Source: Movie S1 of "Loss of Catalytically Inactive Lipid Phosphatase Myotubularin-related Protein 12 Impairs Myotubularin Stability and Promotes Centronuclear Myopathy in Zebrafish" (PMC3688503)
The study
The authors inject morpholinos into one-cell zebrafish embryos to knock down mtmr12, mtm1 or both, and examine muscle structure and movement. mtm1 encodes myotubularin, a lipid phosphatase mutated in human X-linked myotubular myopathy; mtmr12 encodes a related protein that lacks catalytic activity.

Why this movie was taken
It is the touch-evoked response assay, used to assess motor function. Live fish at 3 days post fertilization are stimulated with a needle (the dark pointed object). No fluorescent marker is described for this assay; the frames are greyscale. The caption lists four fish: fish1 wild-type, fish2 mtmr12 morphant, fish3 mtm1 morphant, fish4 mtm1-mtmr12 double morphant. The first and last frames each show a single fish, so the four are probably shown one after another in that order, but the frames supplied carry no labels and the points of change are not given. Frame rate, time scale and scale bar are not stated.

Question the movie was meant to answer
How does each fish move when touched with the needle, and does the response differ among the four groups?

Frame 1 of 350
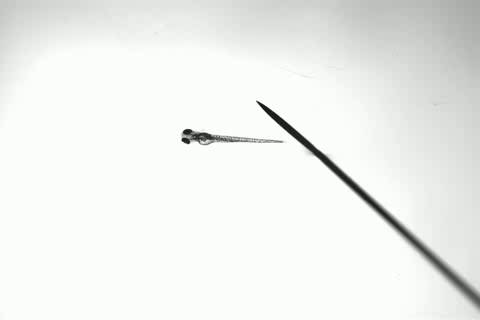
A 3-day-old zebrafish larva, probably the wild-type fish since it comes first in the caption, is resting before its escape reflex is tested. Its trunk and tail are straight, with no bend to either side, so neither flank's muscle is contracting more strongly than the other. Both pigmented eyes, the remaining yolk and a slim, evenly tapering tail are visible, which suggests no gross deformity. The needle lies just behind the tail tip, apparently without touching it.

From other work, touch on the tail excites Rohon-Beard sensory neurons in the spinal cord. Hindbrain and spinal circuits then drive motor neurons on one side, bending the body sharply, before alternating contractions of the segmented axial muscle propel the fish away. Each muscle fibre must carry its action potential inward along T-tubules to triads, where the sarcoplasmic reticulum releases calcium. Myotubularin dephosphorylates PI3P and PI(3,5)P2, membrane lipids that guide trafficking, and its loss disorganises triads and weakens contraction. MTMR12 has no catalytic activity, so it probably acts through a partner such as myotubularin.

The assay therefore reads the whole chain from skin to muscle. A weak escape would fit a muscle defect but could not by itself exclude a sensory or neural one.

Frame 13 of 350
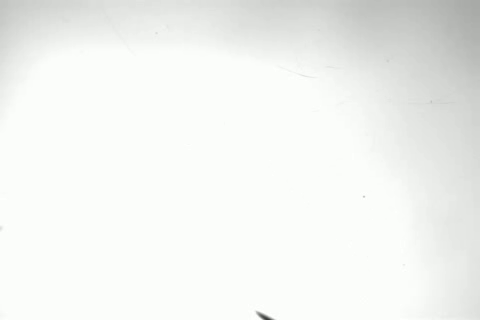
The larva completes a fast escape, so the pathway from skin to muscle is working in this fish. It stays straight while the needle hovers nearby and still when the needle reaches the tail tip at frame 8; the very next distinct image, at frame 11, already shows the response. That argues for touch as the trigger over spontaneous swimming. Because images are repeated for two or three frames, the latency can't be read more finely. At frame 11 a faint straight body overlaps a faint curved shape beside the head. This is probably one exposure catching the fish both at rest and in its first strong bend, though the blur hides the bend's exact form.

By frame 13, one image later, the fish has gone, apart perhaps from a smudge at the edge of the field, ahead of its starting position and toward the side of the bend. If that is the larva, it has covered about two body lengths between images. Clearing the field so soon requires more than a single twitch: probably the opening bend was followed by powerful alternating contractions along the trunk. In other work, larvae at 72 hours typically answer touch this way and often leave the view (PMC2631153). The vigour fits the presumed wild-type identity and provides a benchmark for the later fish.

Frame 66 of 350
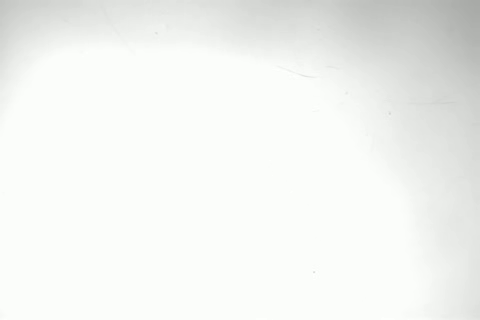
The larva stays out of view throughout this interval, so its single escape carried it beyond the field and it did not return in the frames shown. The faint smudge at the edge, ahead of its starting position, is also gone by frame 22. This fits a last glimpse of the fish leaving, though it doesn't prove it. The needle is withdrawn by then too, so no second touch is seen.

A few suspended particles keep drifting, and one clearly slows. The water is probably still settling after the swim, the needle's withdrawal, or both, so this drift cannot measure muscle force.

In other work, larvae at this age follow the opening bend with a short bout of rhythmic swimming and then stop. Whether this fish is still contracting its trunk or has already come to rest cannot be seen. Its benchmark is therefore a minimum: one touch, enough propulsion to leave the field, and no measure of bout length or fatigue.

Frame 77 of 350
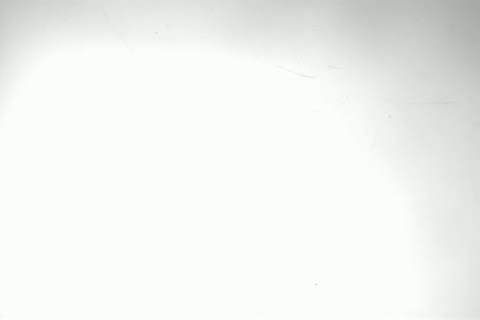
The larva remains out of view and no needle enters, so this interval adds no new test of its touch reflex or its muscle. The escape outcome stands: after one touch the fish left the field, and in the frames shown it has not swum back.

Suspended particles creep on in roughly the same direction without a sudden jolt or swirl, so nothing here points to renewed vigorous tail beating close by. That would fit a larva that has ended its swimming bout and is resting elsewhere, but a fish swimming farther away could leave the same gentle drift, so its muscle activity remains unknown. The continuing absence is best read as the lasting result of the initial escape; it shouldn't be counted as evidence of endurance when the later fish are compared.

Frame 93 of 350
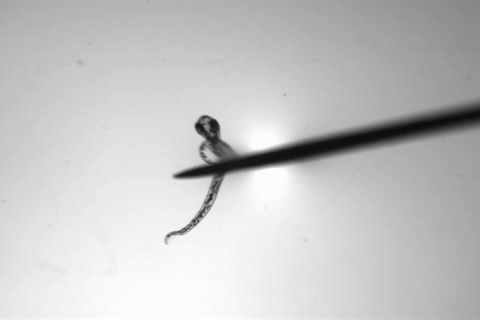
A second larva is now being tested, probably the mtmr12 morphant by caption order, and it has made no escape so far. Its trunk curves and its tail ends in a small hook, unlike the straight first fish. The tail keeps the same position from frame 80 to 93, so the curve looks like a fixed body shape rather than active contraction. In other work such bends accompany poor axial muscle development, but they can also reflect general delay or morpholino toxicity.

The needle crosses over the trunk and shifts along it. The belly's changing outline and the slight head displacement are probably largely distortion by the water surface around the needle, so I would not read them as muscle twitches.

Because the needle may be above the fish, firm contact isn't established. The stillness could reflect weak muscle, as loss of MTMR12 might produce by impairing myotubularin and the triads, or simply that the skin has not yet been properly stimulated.

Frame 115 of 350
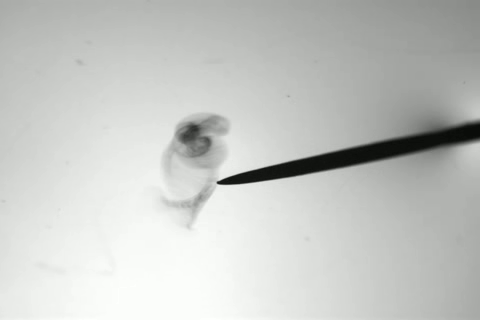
The second larva, presumed to be the mtmr12 morphant, now contracts its trunk, so its touch pathway and at least some axial muscle work. It holds the same curved posture through frame 111 with the needle tip over the trunk just behind the yolk. By frame 115 its head and tail are smeared into several overlapping positions, as expected if the body bends quickly within one exposure. The needle shifts slightly at the same time, consistent with touch as the trigger, though the moment of contact, and so the latency, can't be fixed.

The earlier stillness therefore probably reflected inadequate stimulation more than paralysis. Enough excitation and calcium release evidently remain to drive bending, but whether this becomes effective swimming is unknown, since the fish is still near its starting place.

With the needle clear of the belly, a large round yolk and slim trunk appear, supporting optical distortion earlier. These proportions suggest abnormal or delayed development, which could itself hamper swimming.

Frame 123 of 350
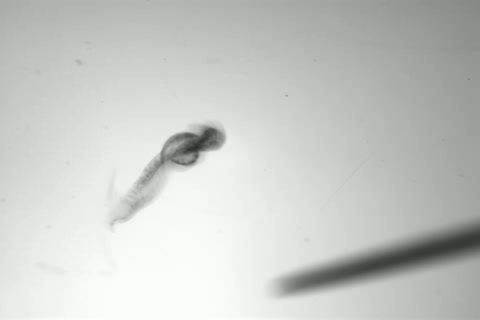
The second larva, presumed to be the mtmr12 morphant, keeps contracting after the first bend but turns on the spot instead of escaping. Its body has swung roughly half a turn by frame 118, and by frame 123 it has swung far round again, yet it stays within about half a body length of its start. The tail is smeared across several positions in both views, so it is still beating while the needle backs away. The motion is therefore the fish's own and more than one twitch.

Spinal circuits and axial muscle evidently sustain repeated contraction, but little of it carries the fish away, unlike in the first fish. Weak fibres with impaired triads could explain this, but so could the fixed curvature, which would steer any tail beat into circling, or the large yolk's drag.

The smeared image is unchanged from frame 118 to 122, so these are repeated frames, not a pause. Each image of this fish lasts about five frames, against two or three for the first, so frame counts cannot compare the speed of the two.

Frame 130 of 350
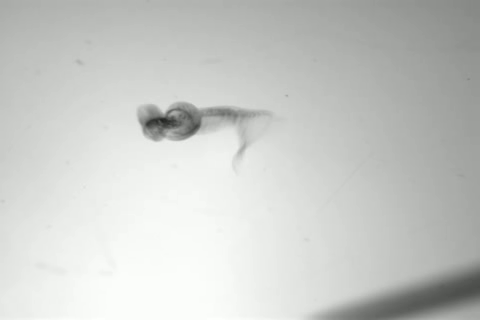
The second larva, presumed to be the mtmr12 morphant, is still swimming without getting anywhere. Its head has swung round again to point nearly the opposite way, while the yolk has shifted by only about its own width, so the body pivots around this heavy front end. The needle has withdrawn further, so the spinal circuits are probably sustaining the bout themselves.

The tail appears in one exposure both nearly straight and sharply bent to one side, with a faint fan between. The rear trunk therefore still makes large, fast bends. A one-sided sweep would turn the fish more than push it, and could reflect the fixed curvature or uneven muscle force; one blurred exposure can't show whether the other side contracts equally. Impaired triads remain possible, but complete failure of excitation or contraction does not fit.

The image holds through frame 127 and changes once, at 128, so neither turning direction nor beat rate can be read.

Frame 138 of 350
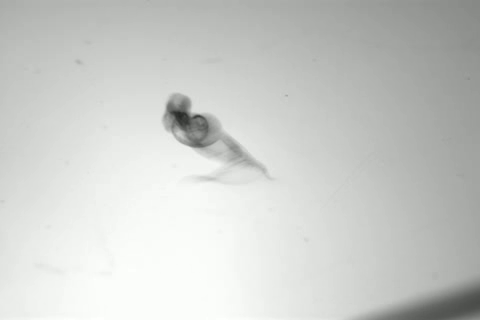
The second larva, presumed to be the mtmr12 morphant, keeps circling with the needle well withdrawn, so repeated muscle contraction continues without fresh touch. Its head points nearly the opposite way at frame 133 and has swung round again by 138, yet the yolk moves only about its own width.

At 133 the trunk and tail fin are smeared on either side of a sharp crossing point, while the yolk stays crisp and the head blurs. The body is therefore flexing around the heavy yolk, with a wave or whip-like bend reaching the fin, more than a stiff hinge would give. At 138, as at 130, the tail sweeps from nearly straight towards what looks like the same flank. Unless the fish has rolled, this strengthens the one-sided explanation for its turning.

Fixed curvature or unequal force could cause that bias. Triad impairment may still weaken each stroke, but this bout gives no clear sign of early fatigue.

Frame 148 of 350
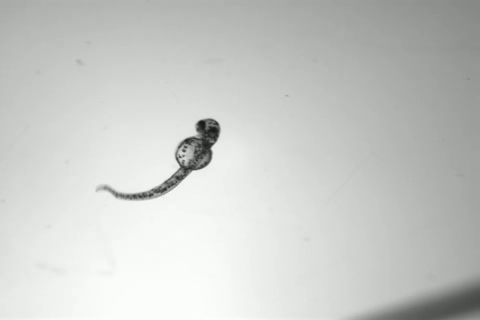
The second larva, presumed to be the mtmr12 morphant, is finishing its bout almost where it began, so sustained muscle activity has turned it repeatedly without an escape. At frame 143 its head again points nearly the opposite way and the tail is smeared by a large sweep. By 148 the head has swung round once more; head and yolk are crisp and only the rear trunk and tail tip still blur slightly, so the last tail movement is just ending.

The images are too far apart to prove a turning direction, but one reading fits them all since 118: the yolk shifts each time roughly the way the head would point midway through a turn toward the curved flank. The fish therefore probably swims forward in very tight circles, about a fifth to a quarter of a body length across, with some thrust left and no straight course.

Its nearly still posture is curved, with a hooked tail tip, much as before touch, which strengthens the case for fixed curvature over active contraction. The curve bends towards the same apparent side as the sweeps at 138 and 143, so body shape probably contributes to the turning. The tilted-looking yolk and trunk leave open whether this is a sideways or partly ventral bend.

Weak contraction from triad defects remains possible, but poor propulsion here cannot be assigned to muscle alone.

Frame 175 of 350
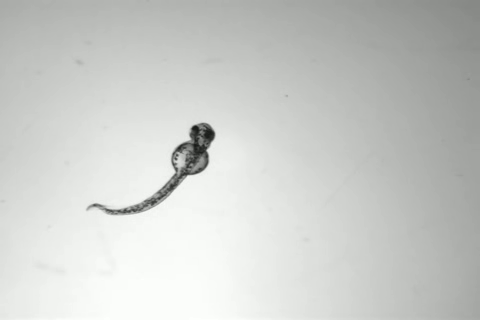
The second larva, presumed to be the mtmr12 morphant, has ended its swimming bout and now rests close to where it was touched. By frame 153 the tail has settled into a new position and is sharp, so the bout's last stroke is over.

From then on the trunk keeps its curve and hooked tip, opening only slightly, while the whole fish creeps tailward by a few hundredths of its length and rolls slightly, bringing the pigmented back further over the yolk. Such slow movement without a tail beat is probably passive drift and settling, perhaps aided by water stirred by the departing needle. A curve that outlasts the contractions favours fixed body shape over sustained muscle tension, although the roll complicates judging its plane, and the slight opening could be either roll or late relaxation.

No new touch occurs, so this rest cannot distinguish fatigue from a normal bout ending.

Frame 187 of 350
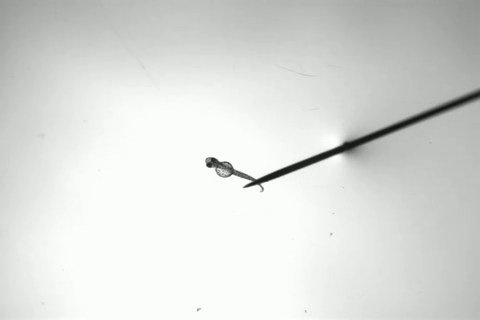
A third larva is now being tested, probably the mtm1 morphant by caption order, and it has not responded so far. Its trunk ends in a down-curved, hooked tail behind a large round yolk, much like the second fish. The curve is the same before the needle arrives and after, so it is not a response to touch; it could be fixed shape, a held posture, or a body lying tilted. If the order holds, both knockdowns share this body form, as expected if the two proteins work together, though shared delay or morpholino toxicity would look similar. In other work, mtm1 morphants at this age often have bent or shortened tails and thinned muscle (PMC2631153).

The needle tip reaches the rear trunk by frame 183 and lies across it by 187, yet the tail is not pushed aside and neither head nor yolk moves. The needle may therefore be passing above the fish without pressing the skin, so this stillness cannot yet be called sensory failure or muscle weakness.

This fish looks about half as long as the second because the magnification is lower. Fixed marks in the field match those of the first fish, so these two are seen at the same scale and their travel can be compared directly; the third looks somewhat shorter, with a much larger yolk.

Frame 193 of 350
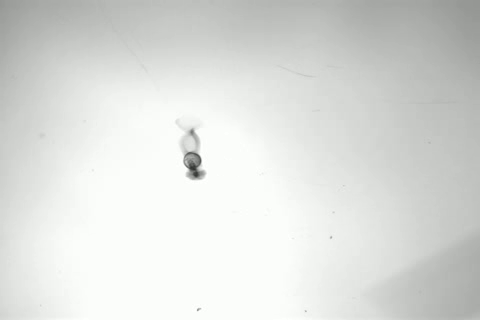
The third larva, presumed to be the mtm1 morphant, responds to touch and beats its tail to both sides, so its sensory path, spinal circuits and muscle on both flanks all work. At frame 188 its rear trunk is displaced at the needle tip, which makes skin contact likely, though this could also be an opening bend. By 190 the head has swung round and the tail is smeared.

At 193 the trunk blurs into a nearly symmetrical loop that closes at a crossing point, with a fan of tail positions beyond and the head smeared sideways. This suggests left-right alternating contractions. The yolk now sits on the midline, so the fish has probably rolled upright.

Yet two images after the first movement the yolk lies only about a third of a body length from its start, while the head has turned well over a right angle. The first fish, filmed at the same scale and image spacing, left the field within a comparable step. Weak strokes from disorganised triads would fit, but so would yolk drag or tail curvature. Frames 190–192 are repeats, so beat rate is unreadable.

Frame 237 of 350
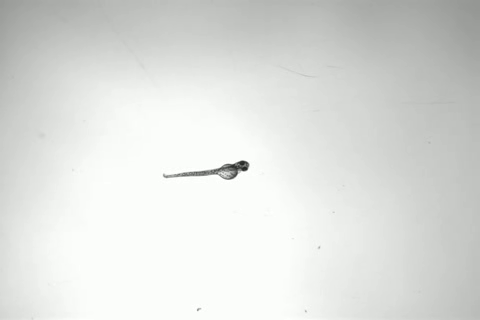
The third larva, presumed to be the mtm1 morphant, swims through a prolonged bout in tight circles and gets nowhere. From frame 193 to 220 its heading turns the same way at every step, a little over two full turns, and the yolk moves along with the heading around a loop only about four-tenths of a body length across. The tail beat therefore does yield forward thrust, some two and a half body lengths of path, but each image advances the fish by only a fifth to a third of its length, whereas the first fish cleared the field in one. The needle is gone by 200, so spinal circuits probably sustain the rhythm without further touch. At 208 the trunk again blurs into a loop with a crossing point, supporting contraction on both flanks.

In other work, touch drives normal rhythmic input to muscle in mtm1 morphants, but their fibres fail to follow fast stimulation (PMC2631153). Weak strokes of that kind would fit here; yolk drag and unequal left and right strokes remain possible, and the steady turning suggests a bias to one side.

By 220 only the rear tail still blurs, and by 223 the whole fish is still. It then drifts slightly without a tail beat and its outline lengthens by about a tenth, as if levelling out or relaxing. A bout normally ends this way, so fatigue is not shown. At rest the trunk is nearly straight, with only the tip hooked, and the fish has partly rolled, so the curve seen before touch was not fixed in the plane of view.

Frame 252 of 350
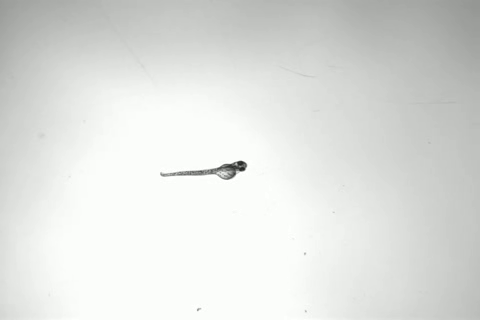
The third larva, presumed to be the mtm1 morphant, stays at rest with no visible tail beat or new touch, so its muscle is not tested again. Its body slips tailward by only a few hundredths of its length and swings very slightly, without bending. A loose particle nearby drifts in roughly the same direction, so the water is probably carrying the fish.

The trunk stays nearly straight and only the tail tip remains hooked. A hook that persists through prolonged rest is better explained by fixed tail shape than by muscle tension.

The larva also remains partly rolled without righting itself. This need not mean weakness: in other work the swim bladder first fills at about 3–4 days (PMC10281257), so a larva this age may not yet have one to hold it upright and could lie on its side between bouts. Nor does the quiet reveal fatigue, which would need a second touch.

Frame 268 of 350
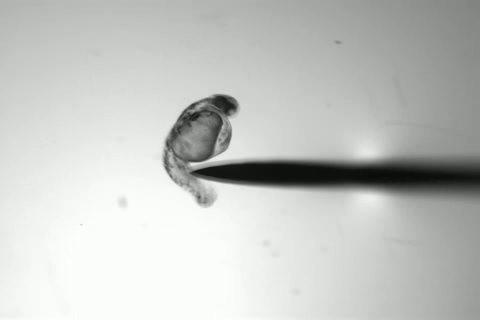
A fourth larva, probably the mtm1-mtmr12 double morphant by caption order, is being tested, and it makes a small flexing movement without leaving. Its trunk looks short and curls around a very large yolk, a more severe body defect than in the second or third fish. This could reflect combined loss of both proteins, but general delay or a heavier morpholino load would look similar; in other work the most severely affected mtm1 morphants also show delay, with odd yolks and reduced body extension (PMC2631153).

The posture holds through frame 260 with the needle tip over the trunk just behind the yolk. At 263 head and trunk are smeared while the needle is sharp, and the head lies closer to the tail; by 268 the body has largely reopened, displaced only slightly. The back moves away from the needle while the needle draws back the other way. A fish moving faster than the needle, and against it, was probably contracting its own muscle, although recoil from an unseen push remains possible.

Some excitation and contraction therefore probably persist. The defocused tail suggests bending or tilting out of view, so neither true trunk length nor stroke strength can be judged. Weak triad-dependent contraction would fit, as would poor thrust from so yolk-heavy a body.

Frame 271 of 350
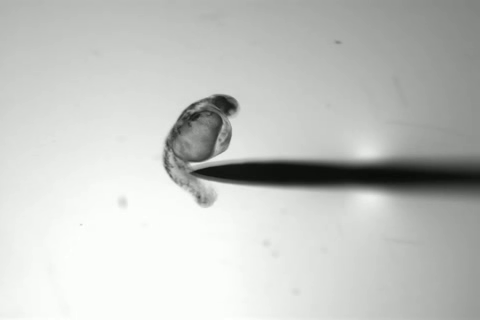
The fourth larva, presumed to be the double morphant, shows no further contraction: head, short trunk and defocused tail keep the partly reopened posture they had at frame 268, with the needle tip still beside the trunk just behind the yolk. Needle and loose particles are equally unchanged, so these are probably repeats of one image, as with the second and third fish. The stillness therefore cannot show that the bout ended after a single flex, or that the muscle failed to answer continued touch.

The curl around the yolk is at least not being deepened or released here. That would suit a fixed body shape, but a repeated image can't separate this from muscle tension. Whether spinal circuits go on to drive a second, opposite bend, as effective swimming requires, has to be judged from later movement.

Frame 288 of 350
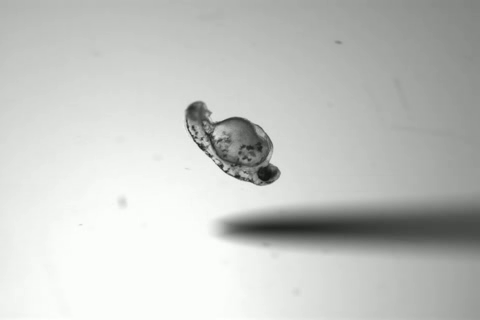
The fourth larva, presumed to be the double morphant, is turned over by the needle without any clear escape swimming. At frame 274 fish and needle blur together, as expected if both leave the focal plane. By 279 the head points more than a right angle from its earlier heading and the yolk lies on the other side of the body axis, so the fish has rolled onto its opposite flank. Such close handling could do this passively, though the blur could hide a contraction.

Once the needle separates, the larva only settles into focus between 285 and 288, with no tail smear and little displacement. Repeated images limit this reading. Touch seems adequate here, so the weak answer fits impaired triad-dependent contraction better than missed stimulation, though sensory failure or severe maldevelopment remains possible. The turnover itself says little about whether the flex at 263 was active, since there the fish and needle moved in opposite directions.

The better-focused trunk still looks short and down-curved, but its tail end stays blunt and soft, so part of that shortness may be tilt.

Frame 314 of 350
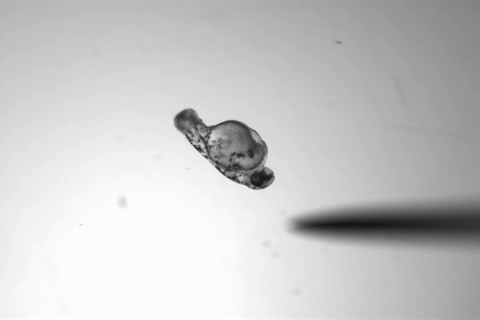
The fourth larva, presumed to be the double morphant, gives no visible swimming answer once the needle leaves it, only a slow roll and a shift of less than about a tenth of its length. Its yolk pigment cells and the strip of back muscle change aspect together, and the tail is never smeared. The movement is greatest around frames 292 to 305, then fades while the needle withdraws faster, so settling after handling is likelier than contraction or dragging.

The trunk looks straighter as the body rolls, so viewing angle contributes to its curve; slow relaxation could add to it. The blunt, defocused tail end probably points out of the focal plane, so the trunk may be longer than it looks.

Unlike the second and third fish, this one shows no sustained bout after touch. Impaired triad-dependent contraction from losing both proteins would fit, but severe maldevelopment, sensory or neural failure, or morpholino toxicity remain possible.

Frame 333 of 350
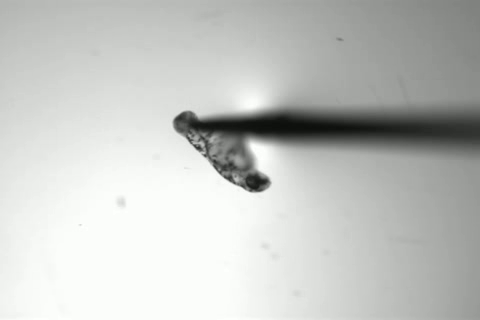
The fourth larva, presumed to be the double morphant, gives no visible contraction when the needle returns, first beside its head and then over its rear trunk. The tail is never smeared, and once the needle leaves the head, the body is almost exactly where it was. Near the needle the head looks squeezed, and later the yolk looks dented. The head's shape returns as soon as the needle moves away, so this is probably distortion by the dimpled water surface. A slight body shift that largely reverses is shared by a loose particle, which suggests moving water. The needle is also out of focus throughout, so it may never have reached the skin, unlike at 263, when needle and fish were in focus together.

In other work, trigeminal neurons sense touch on the head and Rohon-Beard neurons on the trunk (PMC4904276). If the needle touched both regions, failure of one sensory field would be a poor explanation, leaving a shared fault in central circuits or in triad-dependent contraction. Contact is not proven, however, and repeated images could hide a brief twitch.

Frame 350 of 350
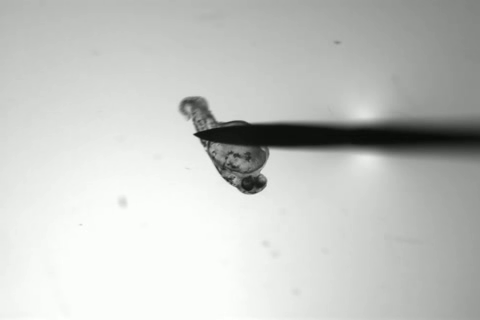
The fourth larva, presumed to be the double morphant, still makes no escape, but its rear trunk moves at the very end. Apart from a small tail shift by 343, as the needle comes into focus, it holds its posture through frame 348. In the last image the tail has swung well over, exposing more trunk and a hooked tip, while the head barely shifts. The needle is now sharply focused with the fish, so contact is likelier. Its tip draws back by about as much as the tail moves sideways and in the same direction, so passive levering or dragging is as likely as a weak touch-evoked contraction, and the movie ends before any second bend could show.

The trunk is clearly longer than it looked earlier, so foreshortening exaggerated its shortness. The yolk's outline rounds out as the surface dimple moves off, confirming distortion.

Overall, the first fish escapes, the second and third beat and circle in place, and the fourth hardly responds, with one small flex at 263 its best evidence of contraction. This ranking suits worsening triad-dependent contraction, but one fish per group, body deformity and unproven contact mean muscle isn't isolated as the cause.

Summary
In zebrafish larvae, touch excites sensory neurons, hindbrain and spinal circuits recruit motor neurons, and axial muscle bends the trunk in alternation. In other work, triads link each muscle action potential to calcium release, and loss of myotubularin disorganises them while touch-evoked nerve input to muscle stays normal (PMC2631153). No time scale is given. Images are repeated, for two or three frames in the first and third fish and about five in the second and fourth, so frame counts are poor clocks.

Identities below follow caption order. The straight first fish (wild-type) rests at frame 1, is touched by 8, responds at 11 and has left its place by 13. The curved second fish (mtmr12 morphant) is tested from 78, bends at 113, then beats its tail and circles tightly until about 148–153. The third (mtm1 morphant) responds around 188–193, flexes to both sides, circles on the spot and is still by 223. The fourth (double morphant), with a very large yolk, makes a small, probably active flex at 263–268, is turned over by 279 probably passively, and shows only a late tail swing at 349–350. The latter three fish show excess yolk, so maldevelopment accompanies weak propulsion.

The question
The movie answers this partly. The response clearly differs: the first fish escapes from the field after one touch (8–13); the second and third keep beating but circle near their starting places (113–148 and 188–220); the fourth makes no sustained swimming despite repeated needle approaches (253–350). The first and third fish share scale and image spacing: the first clears the field in one image, while the third advances only a fifth to a third of its length per image. Both presumed single morphants therefore retain excitation and contraction but lose effective propulsion, and the presumed double morphant is worst affected.

The movie cannot show that muscle is the cause. Identities are inferred, each group has one fish, contact is often uncertain, touch sites and magnification differ between some clips, and absolute speed or force cannot be measured.

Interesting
1. The third fish swims forward yet turns one way at every step, making a little over two turns around a loop about four-tenths of a body length across (193–220). Rhythm generation is evidently spared while thrust is low and steering biased, by weak fibres, yolk drag or body shape. The circling is clear, its cause uncertain. High-speed tracking with motor nerve recordings and isolated-muscle force measurements would separate these.

2. The second fish probably circles too, toward the flank its trunk curves to, which is also where its tail sweeps appear to go (128–143). Fixed curvature or unequal muscle force could steer it; confidence is moderate because images are sparse, blurred and affected by rolling. Filming many fish from two angles, and comparing trunk shape under anaesthesia, would test this.

3. The fourth fish has the largest-looking yolk and weakest response. Combined loss may also impair growth or yolk use, or total morpholino dose may be toxic. In other work the most severe mtm1 morphants were also delayed (PMC2631153). The large yolk is clear, its cause unknown. Dose-matched controls, mRNA rescue, stable mutants, and direct muscle stimulation with calcium imaging would distinguish delay, toxicity, neural failure and triad failure.

